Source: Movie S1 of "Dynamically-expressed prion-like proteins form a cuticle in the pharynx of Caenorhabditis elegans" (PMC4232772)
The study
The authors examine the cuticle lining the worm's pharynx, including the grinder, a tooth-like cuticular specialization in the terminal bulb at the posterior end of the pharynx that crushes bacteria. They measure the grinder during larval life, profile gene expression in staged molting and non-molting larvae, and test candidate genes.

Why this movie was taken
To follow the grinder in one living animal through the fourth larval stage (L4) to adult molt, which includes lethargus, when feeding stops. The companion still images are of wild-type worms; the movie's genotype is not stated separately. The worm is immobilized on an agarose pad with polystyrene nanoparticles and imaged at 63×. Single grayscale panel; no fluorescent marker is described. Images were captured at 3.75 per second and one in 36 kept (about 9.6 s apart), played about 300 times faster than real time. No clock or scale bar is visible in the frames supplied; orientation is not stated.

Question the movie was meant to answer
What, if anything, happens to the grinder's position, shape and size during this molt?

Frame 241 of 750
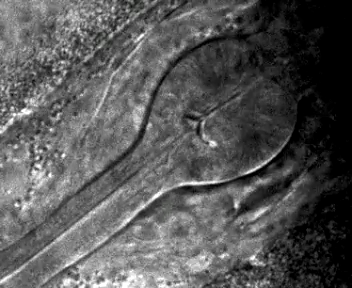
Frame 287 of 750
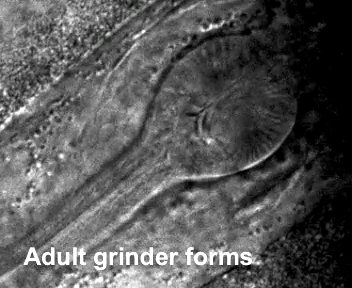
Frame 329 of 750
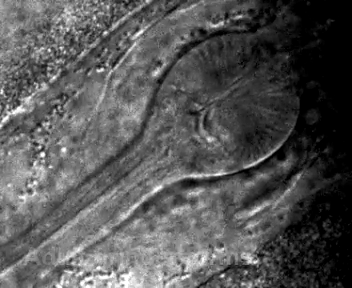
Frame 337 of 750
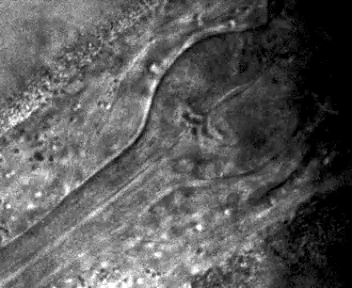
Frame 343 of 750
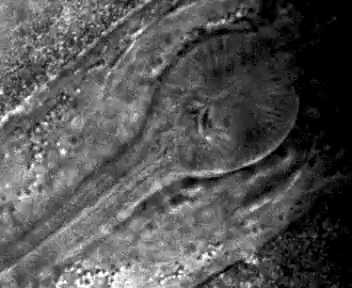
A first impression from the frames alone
The second contour seems to open on the isthmus side of the bright tip, so the tip may already belong to the adult plate. Seen: the hooked lower plate becomes a compact bright tip by frame 171. From 278 to 329 an extra pale edge appears on the isthmus side of that tip, while the tip moves very little in the field. Inference: the stationary tip could be the leading edge of the new plate and the separating piece the old plate peeling forward. My notes instead assumed that the bright-tipped contour was old and the new one arose behind it. If this second reading is right, adult cuticle was optically visible by about 27 min, well before the caption and my estimate of about 41 min, and onset of formation would overlap the early displacement of the L4 tooth. Established knowledge: new cuticle is laid down between the muscle and the old cuticle, which permits both readings. A change of depth could also double the edge.

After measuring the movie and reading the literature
Bright tip is the old tooth, not new
In one filmed worm replacing its food-crushing throat tooth, the bright tip suspected of being the new tooth is best read as the old one sliding forward, with the new tooth appearing behind it as the published paper says.

When a worm molts it must replace the hard tooth in its pharynx. The first reader proposed that a bright tip seen from frame 171 was already the adult tooth, and that a pale edge on its isthmus side was the old tooth peeling away. That would make adult cuticle visible by about 27 minutes.

No label, z-stack or second animal exists, so what follows rests on one lower arm in one worm, and on continuity and position rather than molecular identity.

With the frames aligned on the pharynx and the grinder masked out, the bright tip can be followed in 165 of 165 decoded frames back from 329 to the L4 tooth of frame 1, with no step above 2.2 px. It moves 10 px toward the isthmus in that time, 3.8 px of it in the disputed interval, roughly with the dark L4 plate (3.4 px) and its bright flank (5.1 px).

A second contour does open, but on the intestinal side. Its dark band exceeds baseline in 0 of 20 frames before 240 and in 39 of 39 from 253 to 329. A second tip of the same shape lies 12-17 px toward the intestine in 9 of 9 blocks from 245 to 435, with strength rising from 0.23 to 0.55 while the old tip fades. The caption announcing the adult grinder fades in at 247-255, in step with the measured onset.

Some measurements pull the other way. The isthmus-side patch also resembles the tip in part, and at 265-279 it is stronger than the intestinal twin (0.43 against 0.29). But it is present by 171-185, before any doubling, and drops to 0.19 after the refocus, so it does not behave like a separating plate. Its cause is untested. The tip cannot be followed through the refocus at 331-343, and afterwards both contours shift back together toward the intestine. Upper-arm profiles were inconclusive.

The source paper states the result: the L4 grinder moves anteriorly and the adult grinder forms posterior to it, and Fig. 1A labels them so. Figs 2C and 5C show two coexisting cuticular grinders by label and stain, without telling old from new. The nearest other paper, PMC7239488, shows by electron microscopy that the adult grinder is laid down basally while the old one is displaced and degraded. Overlap is therefore already known and does not need the tip to be adult. I put about 93% on the tip being larval.

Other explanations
1. The tip is adult and the isthmus-side edge is the peeling L4 plate (the finding): about 3%. For: an isthmus-side patch exists and at 265-279 is stronger than the intestinal twin. Against: the tip already exists in frame 1 and is unbroken to 329; the patch is there by 171-185, before any doubling, and falls to 0.19 strength after the refocus; the contour that persists is on the other side.

2. The doubling is only a focus effect: about 4% for the doubling, about 50% for the isthmus patch. For: the posterior band weakens at the focus change in frame 263, wall contrast falls over 250-330, and the patch changes sharply after the refocus. Against: the band stays above threshold in 39 of 39 frames from 253 to 329 and 204 of 204 from 343; two contours are visible by eye in 331-341 despite the different plane. The 6 of 6 frames at 331-341 are not counted, because tracking there is unreliable.

3. Adult material faintly visible before frame 245, behind the tip: about 15%. For: r 0.66, strength 0.17 at 221-235, matched by only 0.3% of tissue positions. Against: r 0.48 at 201-215 is background, and a similarly rare match (r 0.70, strength 0.13) occurs at 61-75, well before the event.

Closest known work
PMC4232772 (opened; source): same movie, same order, old anterior and new posterior. It reports no edge tracking in the passages read.
PMC7239488 (opened; Teething during sleep, 2020), the nearest other paper: DIC time-lapse shows two grinders, smaller anterior and larger posterior, at 15-30 min after pumping stops; electron microscopy shows L4 cuticle separating by 5 min, no adult grinder discernible at 10 min, clearly recognizable at 15 min, deposited basally while the L4 grinder is displaced and degraded. Same event and same overlap. It differs in using EM and a pumping-stop clock, which this movie lacks, so minutes cannot be compared directly.
PMC9629831 and PMC4237402: seen in search only, not opened.
What is left as new: only a frame-by-frame measurement of a known event, and a minor unexplained pale patch.

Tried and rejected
Registration to one fixed reference lost quality late in the movie; a sequential reference was used, which fits poorly at 331-341, 403 and 545. A wall-only check agreed between walls, but the tip template jumped to the second tip, which led to the template search of a check. That search was lopsided (10 px toward the isthmus, 20 px toward the intestine), so it was rerun on both sides with a tissue null. The rerun revealed the isthmus-side partial match that a check had missed. In the 1-15 block the intestinal-side score is partly the old tip itself, not yet moved. Band onset at the lowest sampling line (frame 343) came from a noisy baseline and disagrees with the two other lines (253 and 273). The focus test of the patch was inconclusive: little change at 263, weaker at 315-317, back at 319. Upper-arm profiles were inconclusive.

